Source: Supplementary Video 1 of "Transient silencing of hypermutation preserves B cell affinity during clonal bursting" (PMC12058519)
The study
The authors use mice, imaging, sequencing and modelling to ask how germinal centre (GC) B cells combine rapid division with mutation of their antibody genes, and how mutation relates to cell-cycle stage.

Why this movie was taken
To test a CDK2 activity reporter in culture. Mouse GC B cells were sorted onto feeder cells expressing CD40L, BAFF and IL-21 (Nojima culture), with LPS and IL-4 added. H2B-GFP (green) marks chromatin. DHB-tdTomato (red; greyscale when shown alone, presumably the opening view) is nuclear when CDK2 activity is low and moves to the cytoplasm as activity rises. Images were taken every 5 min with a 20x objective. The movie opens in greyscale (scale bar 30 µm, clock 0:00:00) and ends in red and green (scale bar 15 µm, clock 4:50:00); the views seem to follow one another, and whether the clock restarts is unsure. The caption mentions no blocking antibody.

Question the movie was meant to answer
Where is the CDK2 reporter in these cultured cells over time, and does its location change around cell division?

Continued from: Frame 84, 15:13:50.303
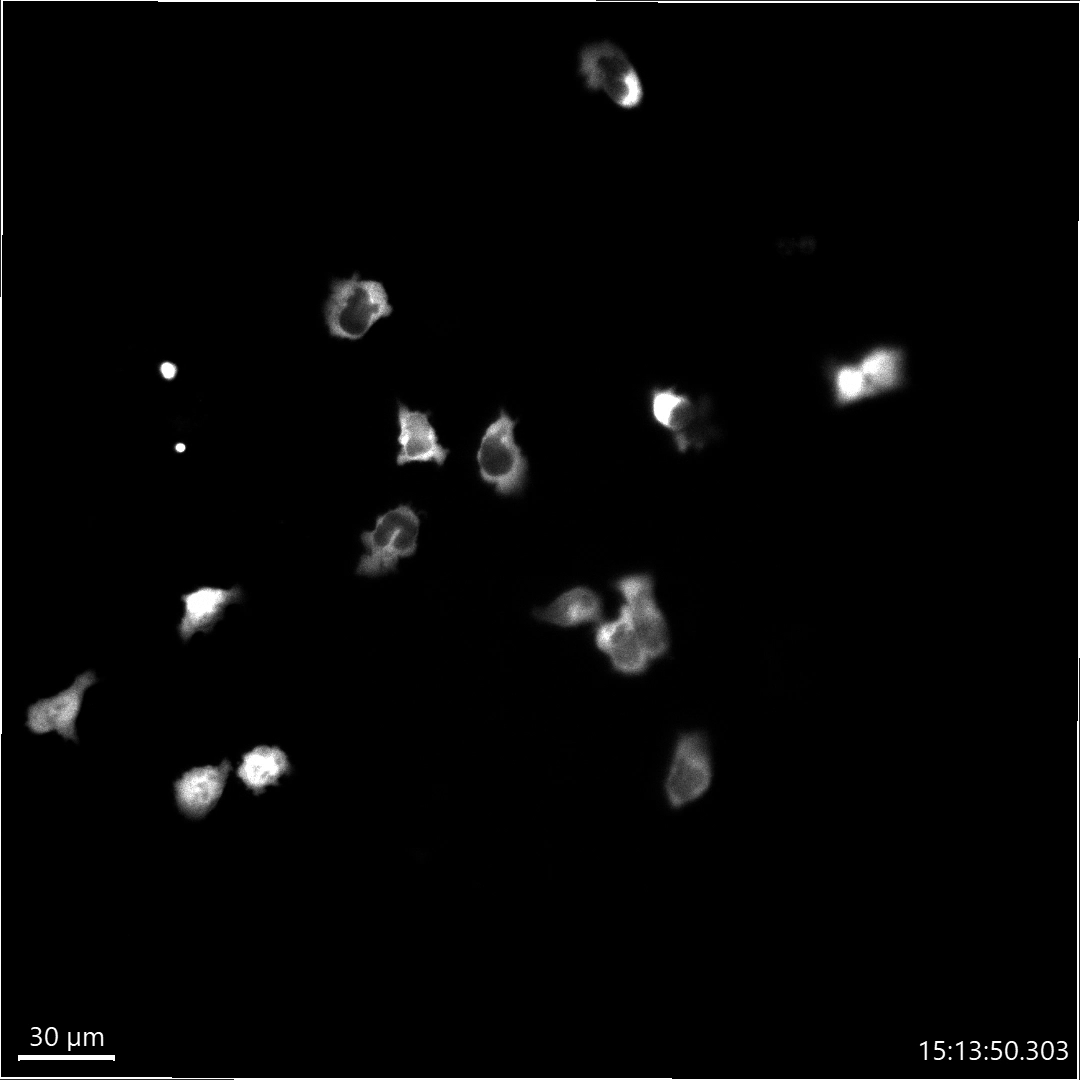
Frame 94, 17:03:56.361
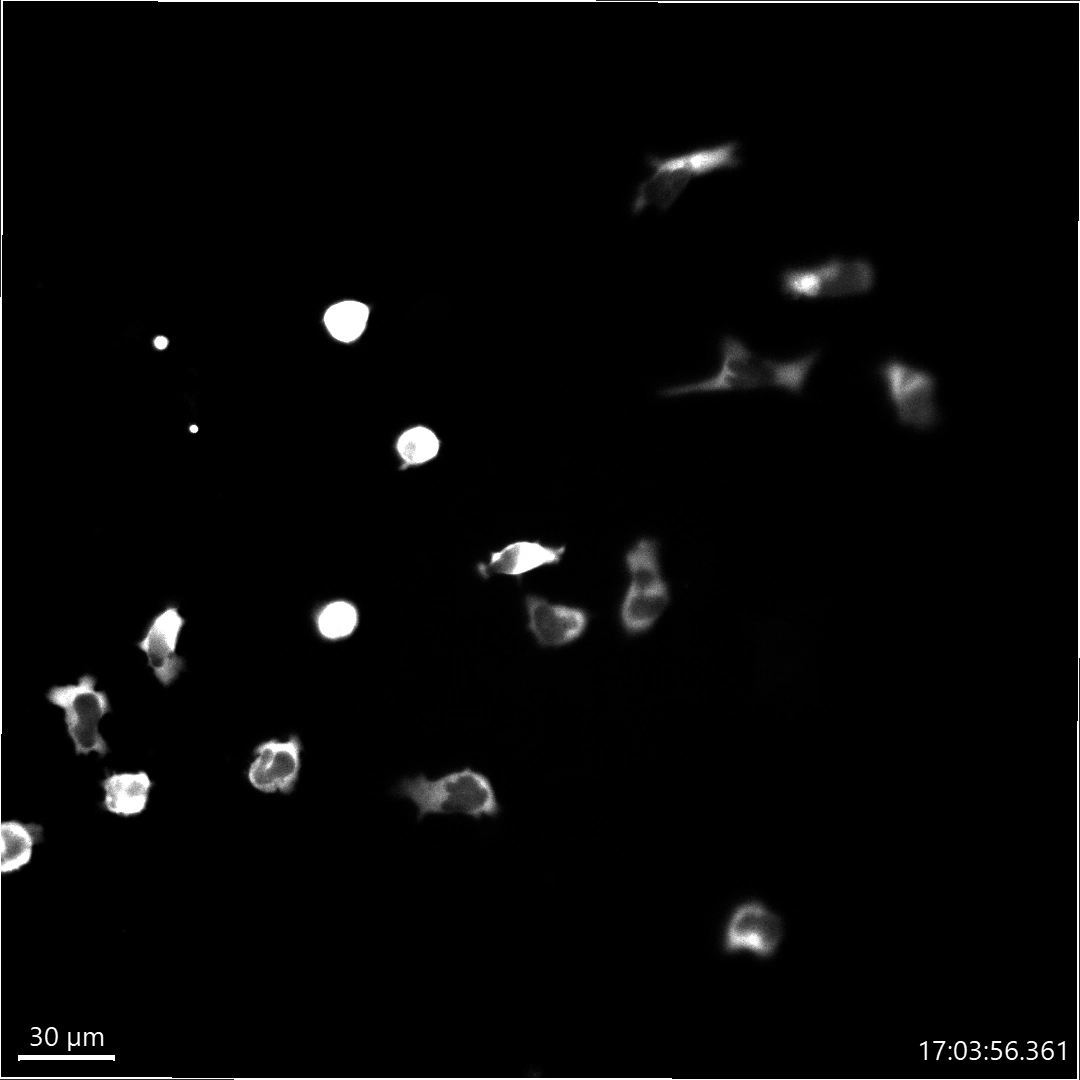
No B cell clearly divides in this interval; instead, the newborns from the last burst restore CDK2 activity while several cells lose their crawling shape and round up. Of the four born at the edge by 14:40, two show faint dark lobes at 15:46, and most of the group has distinct reporter-poor nuclei by 16:08 to 17:03, about one to two and a half hours after division. The crawlers' daughters show clear exclusion by about 15:35. The blurred pair separates, supporting its division, but is too unfocused to time.

Four cells that excluded DHB-tdTomato are bright spheres by 16:30. I would not call this mitosis: one still has a dark nuclear profile at 16:30, and another re-spreads undivided by 17:03 with a darker nucleus. A newborn also rounds about an hour after birth, then elongates again. Rounding is therefore probably reversible loss of adhesion or polarity, with thicker cells appearing brighter. The three still round could yet divide, as the earlier cluster did.

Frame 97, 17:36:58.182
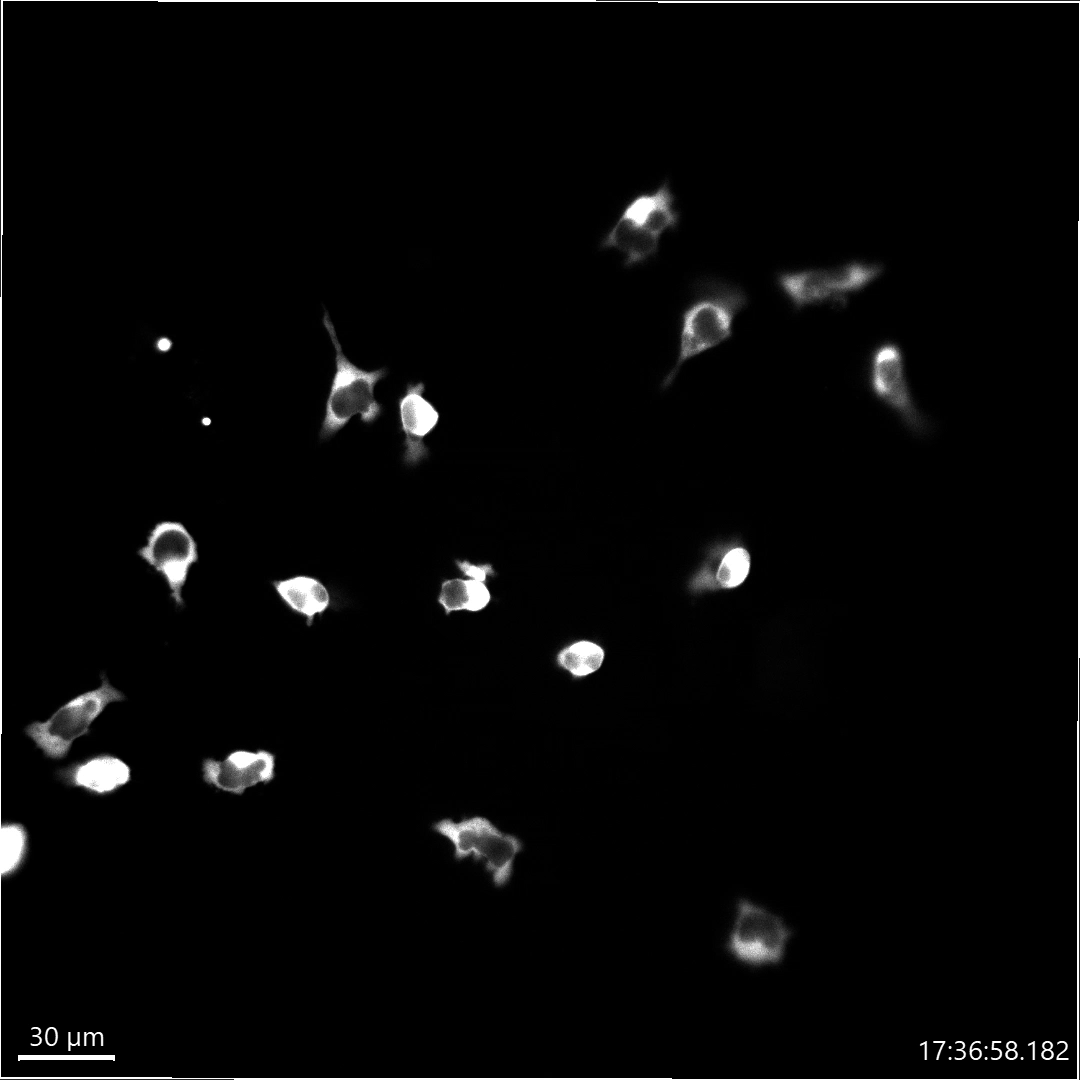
The B cells continue in interphase with CDK2 active: the three still-round cells re-spread without dividing, so their rounding was reversible. One puts out points by 17:14 and by 17:25 is a tailed, crawling cell whose two-lobed nucleus clearly excludes DHB-tdTomato. Another loses its visible nuclear profile at 17:14 but regains it 11 minutes later; the third shows nuclear profiles again by 17:36. With no daughters, nuclear envelope breakdown is unlikely; thick, saturated cytoplasm probably hid the nuclei.

The bright spindle-shaped cell repeats this, rounding by 17:25 and showing a dark nucleus and side protrusion at 17:36. The cells probably switch between adhesive spreading and contractile rounding, perhaps through changing actomyosin tension, independently of the cycle. Two neighbours touch, then separate, both still undivided.

Near and at the edge, two cells become bright and lose visible exclusion. If they were born around 14:40, mitosis after about three hours is improbable, but daughters or a returning nucleus must decide.

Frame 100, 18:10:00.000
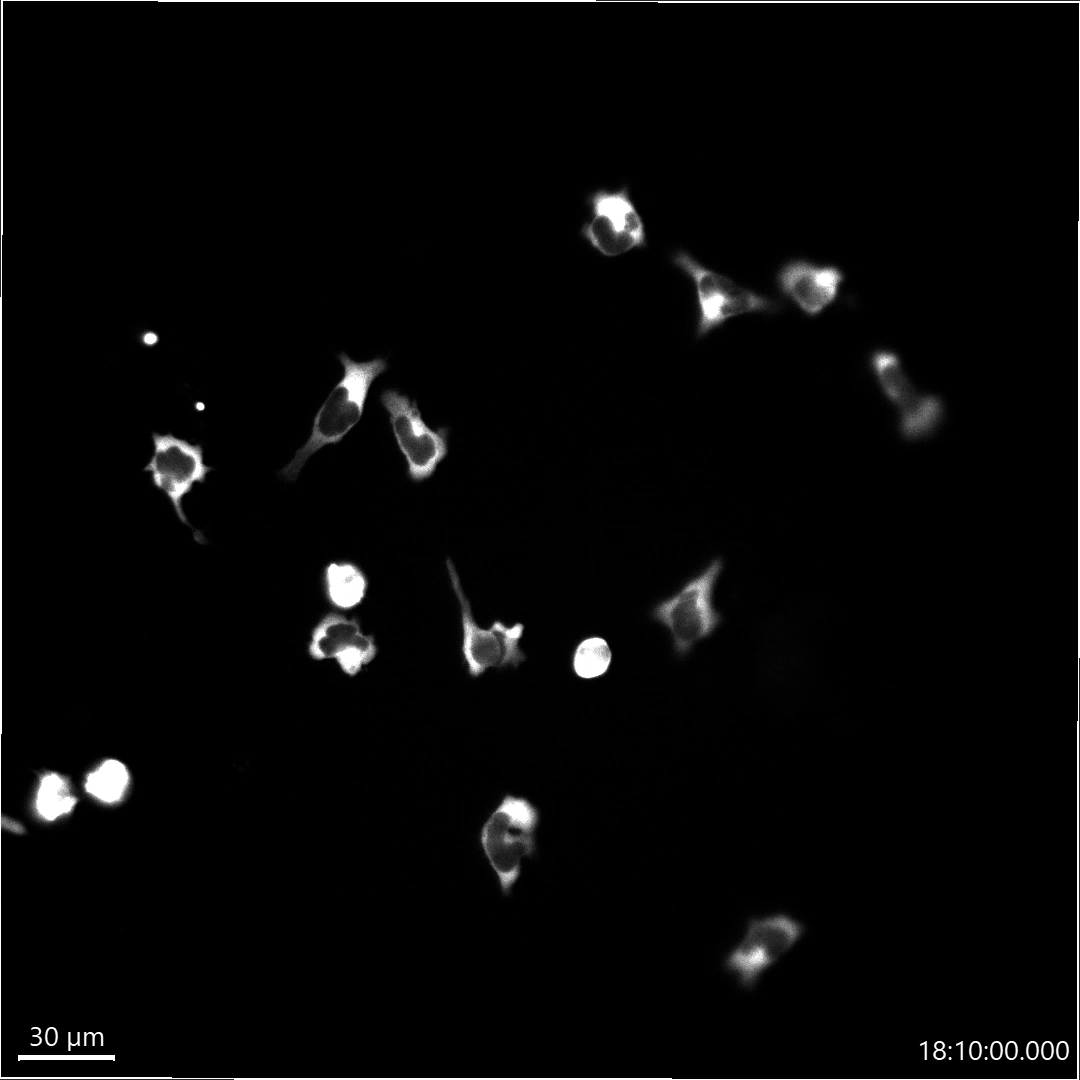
The B cells stay in interphase with CDK2 active, and no division is evident. Rounded cells keep re-spreading: the bright cell beside the long-tailed one flattens into a crawler by 17:58, showing an intact nucleus that excludes DHB-tdTomato, and two others stretch out similarly. Near the edge, the bright cell regains dark nuclear profiles at 17:47, which argues against its earlier brightening being mitosis. The edge cell dims, but too little of it is in view to judge.

Other cells round up in turn. Two near the centre lose distinct nuclei but keep faint darker spots, so prophase, mitosis or simple detachment remain possible. By 18:10 two bright cells lie side by side near the edge. Each is as large as the single bright cell was at 17:58, and the total of about 17 cells in view does not rise, so a spread neighbour probably rounded up beside it; daughters should each be clearly smaller. Reporter location therefore tracks the cycle only where the nucleus is resolved; rounding or brightness alone does not.

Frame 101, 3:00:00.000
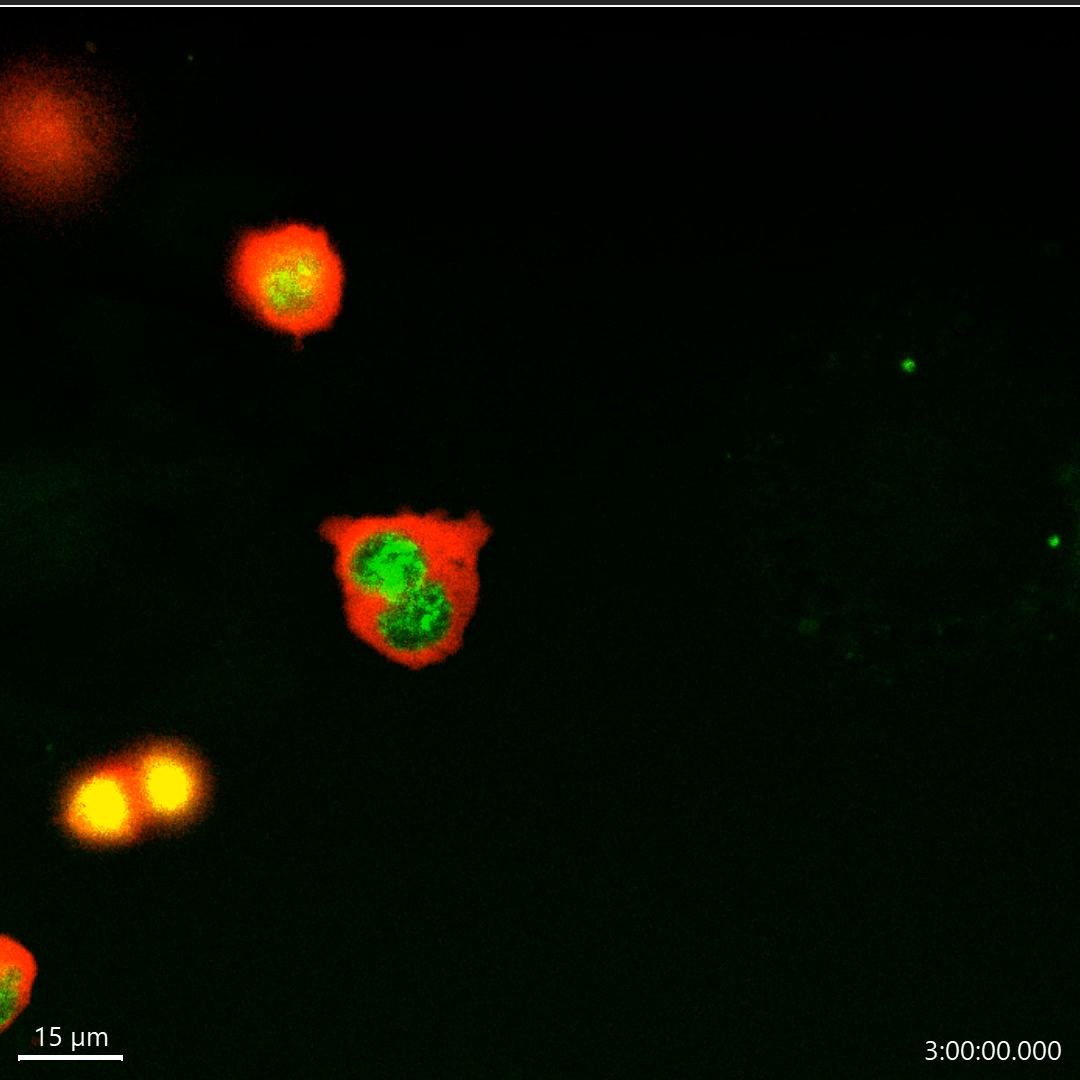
These B cells span several CDK2 states, and H2B-GFP now identifies their nuclei directly. The movie has switched to a closer two-marker view with a different clock reading, so I cannot trace these cells to the earlier ones or infer what happened between views.

The large central cell, over 20 µm across, excludes DHB-tdTomato from two touching chromatin-filled lobes. This shows that such dark compartments can be nuclei and indicates high CDK2 activity, probably S or G2. Its textured, uncondensed chromatin argues against mitosis, but a lobed nucleus and two nuclei remain possible.

The smaller round cell, about 15 µm wide, keeps some reporter over its chromatin, suggesting intermediate CDK2 activity, although out-of-focus cytoplasm could contribute. In the adjoining pair, both markers concentrate together in two compact centres, as expected for newborn sisters with low CDK2 activity. Blur and saturation leave condensed, dying cells possible, and no division has been seen here.

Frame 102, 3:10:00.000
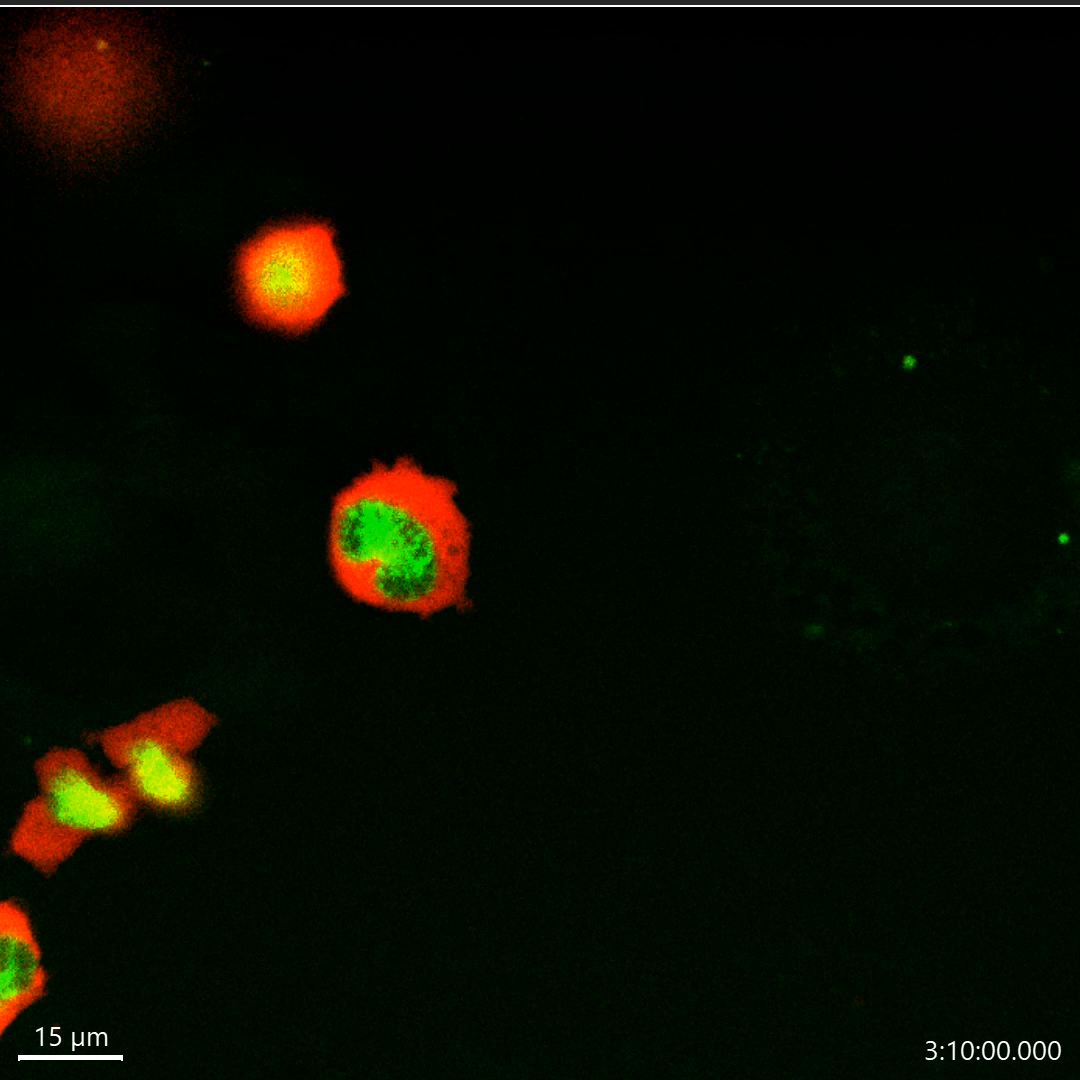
The two paired B cells spread rapidly onto the culture surface, which supports living, probably newborn sisters and makes dying, condensed cells unlikely. Within 10 minutes, these compact spheres become angular, flattened cells with thin cytoplasm, and their nuclei lie close together. DHB-tdTomato still overlaps H2B-GFP in both nuclei and looks at least as strong there as in the cytoplasm, so CDK2 activity is probably low, as after mitotic exit. The nuclei may also be thicker than the surrounding cytoplasm, so the degree of nuclear enrichment is uncertain, and the division itself was not seen. The drop in overall brightness probably comes from flattening and focus, not reporter loss.

The large central cell has one nucleus: its two chromatin lobes are now broadly joined in a kidney shape, resolving the earlier doubt. It retracts its corners and becomes rounder, yet chromatin stays uncondensed and reporter stays excluded, so this is still interphase with high CDK2 activity. The smaller round cell keeps its mixed pattern, with more blur.

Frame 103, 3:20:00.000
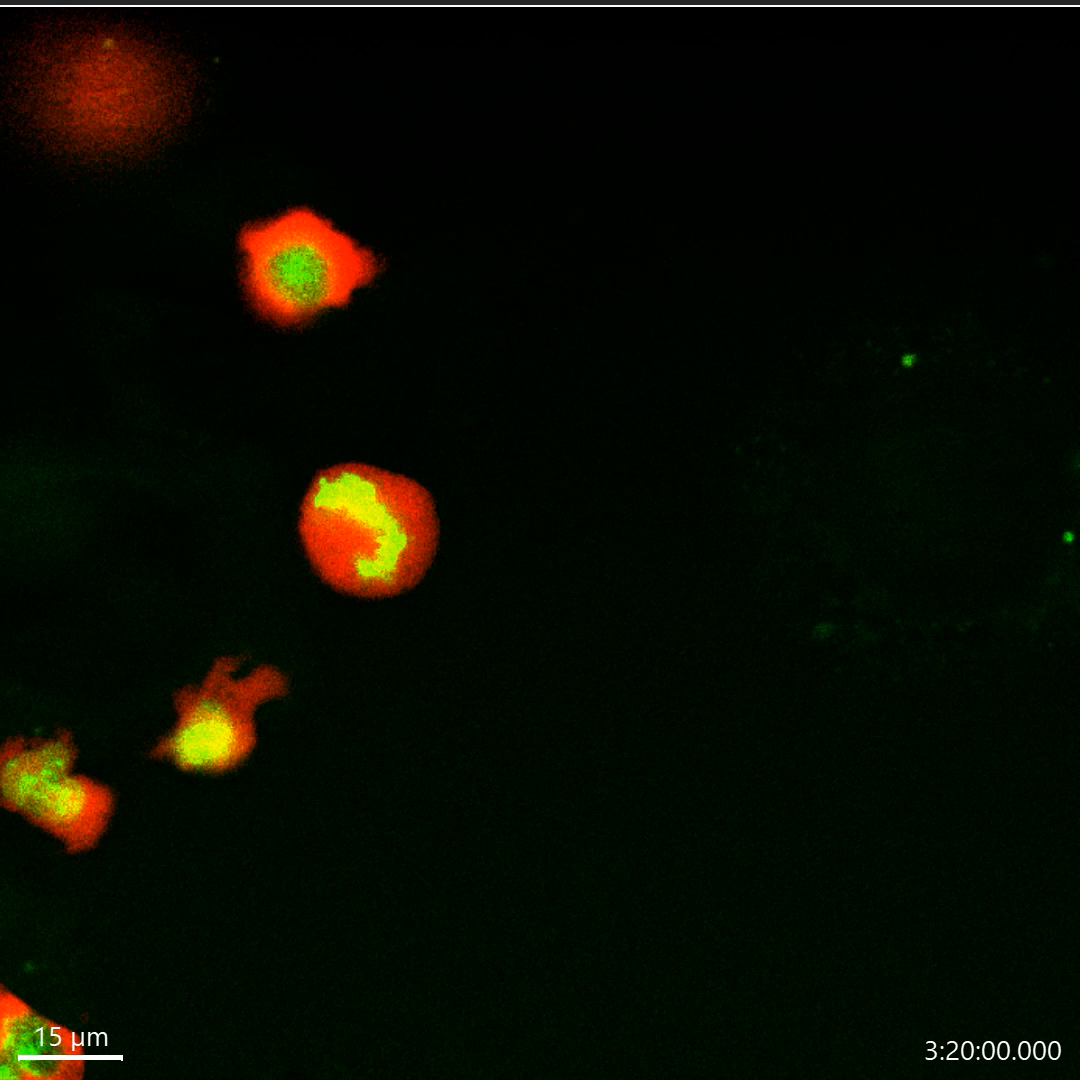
The large central B cell has entered mitosis, and H2B-GFP now confirms what the single-marker view could only suggest. Within 10 minutes its kidney-shaped nucleus becomes a compact, ragged, curved chromosome band, and the cell smooths into a sphere about 20 µm wide. DHB-tdTomato now surrounds and overlaps the chromosomes, as expected when Cdk1 drives condensation and nuclear envelope breakdown; this mixing is not a fall in CDK2 activity. The bent band suggests prometaphase, with chromosomes not yet aligned on a straight plate. The rounding I called interphase at 3:10 was therefore probably the approach to mitosis.

The probable sisters crawl apart, their nuclei going from about 11 to over 20 µm apart. One still has reporter concentrated over its nucleus, fitting low CDK2 activity; the other's irregular nucleus shows less overlap, perhaps from shape or focus.

The smaller round cell spreads and now shows a reporter-poor nucleus. CDK2 may be rising, but sharper focus probably explains much of so quick a change.

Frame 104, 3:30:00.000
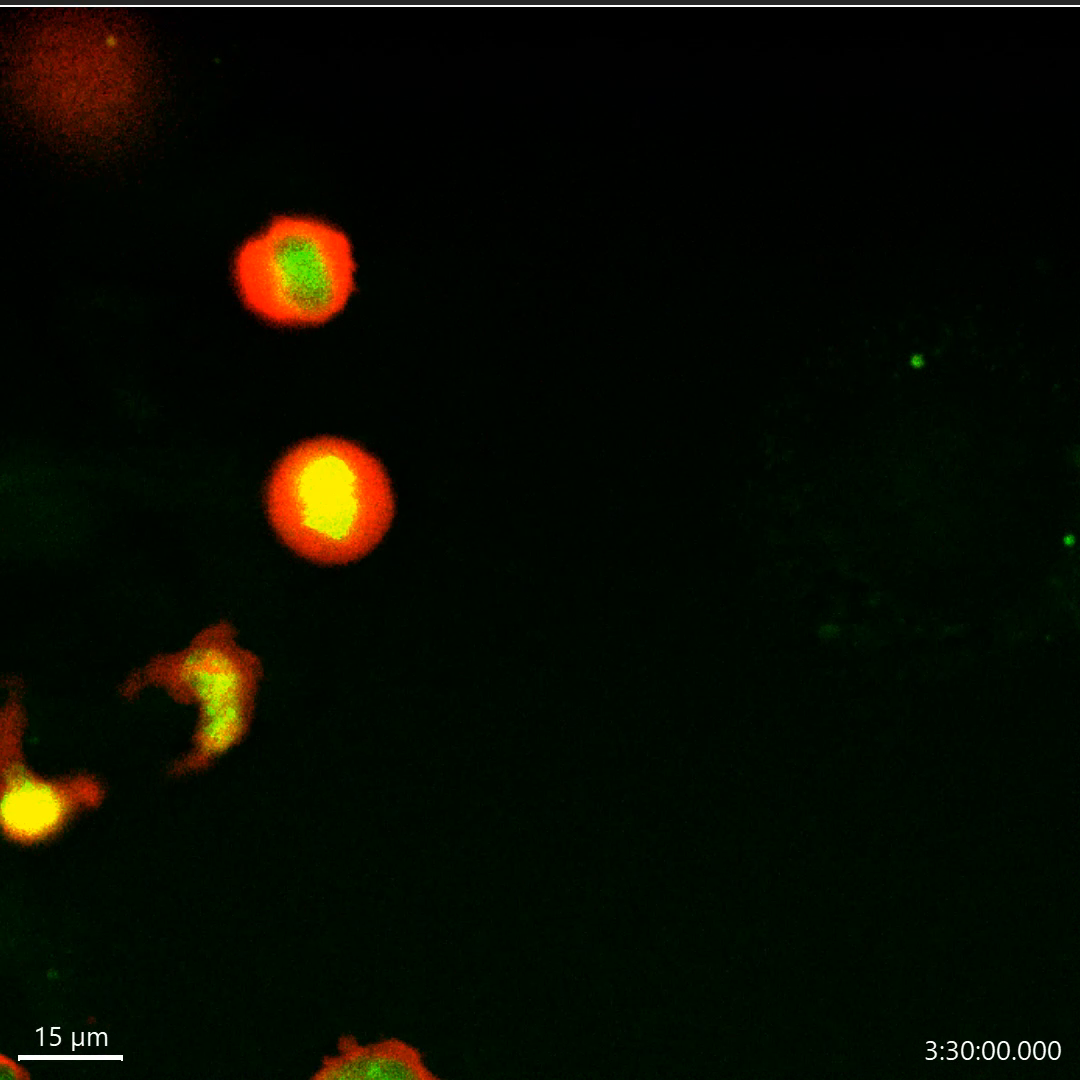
The mitotic B cell is gathering its chromosomes at the cell's middle, going from probable prometaphase to about metaphase within 10 minutes. Its curved band is now a compact central block about 12 µm long and 8 µm thick, and the cell is a smoother sphere about 18 µm wide. Kinetochore microtubules probably drive this congression, though they are not labelled. The block is thick for an edge-on plate, so it may be tilted; very early anaphase is possible, but no gap is visible. DHB-tdTomato still fills the cell and overlaps the chromosomes.

The probable sisters keep crawling, and the soft nucleus of one stretches into a crescent about 15 µm long. The edge sister's nucleus rounds up and again holds strong reporter, so its weaker overlap at 3:20 was probably shape or focus; both still fit low CDK2 activity.

The smaller upper cell retracts its corners, yet its uncondensed nucleus still excludes reporter, making substantial CDK2 activity more likely than focus alone.

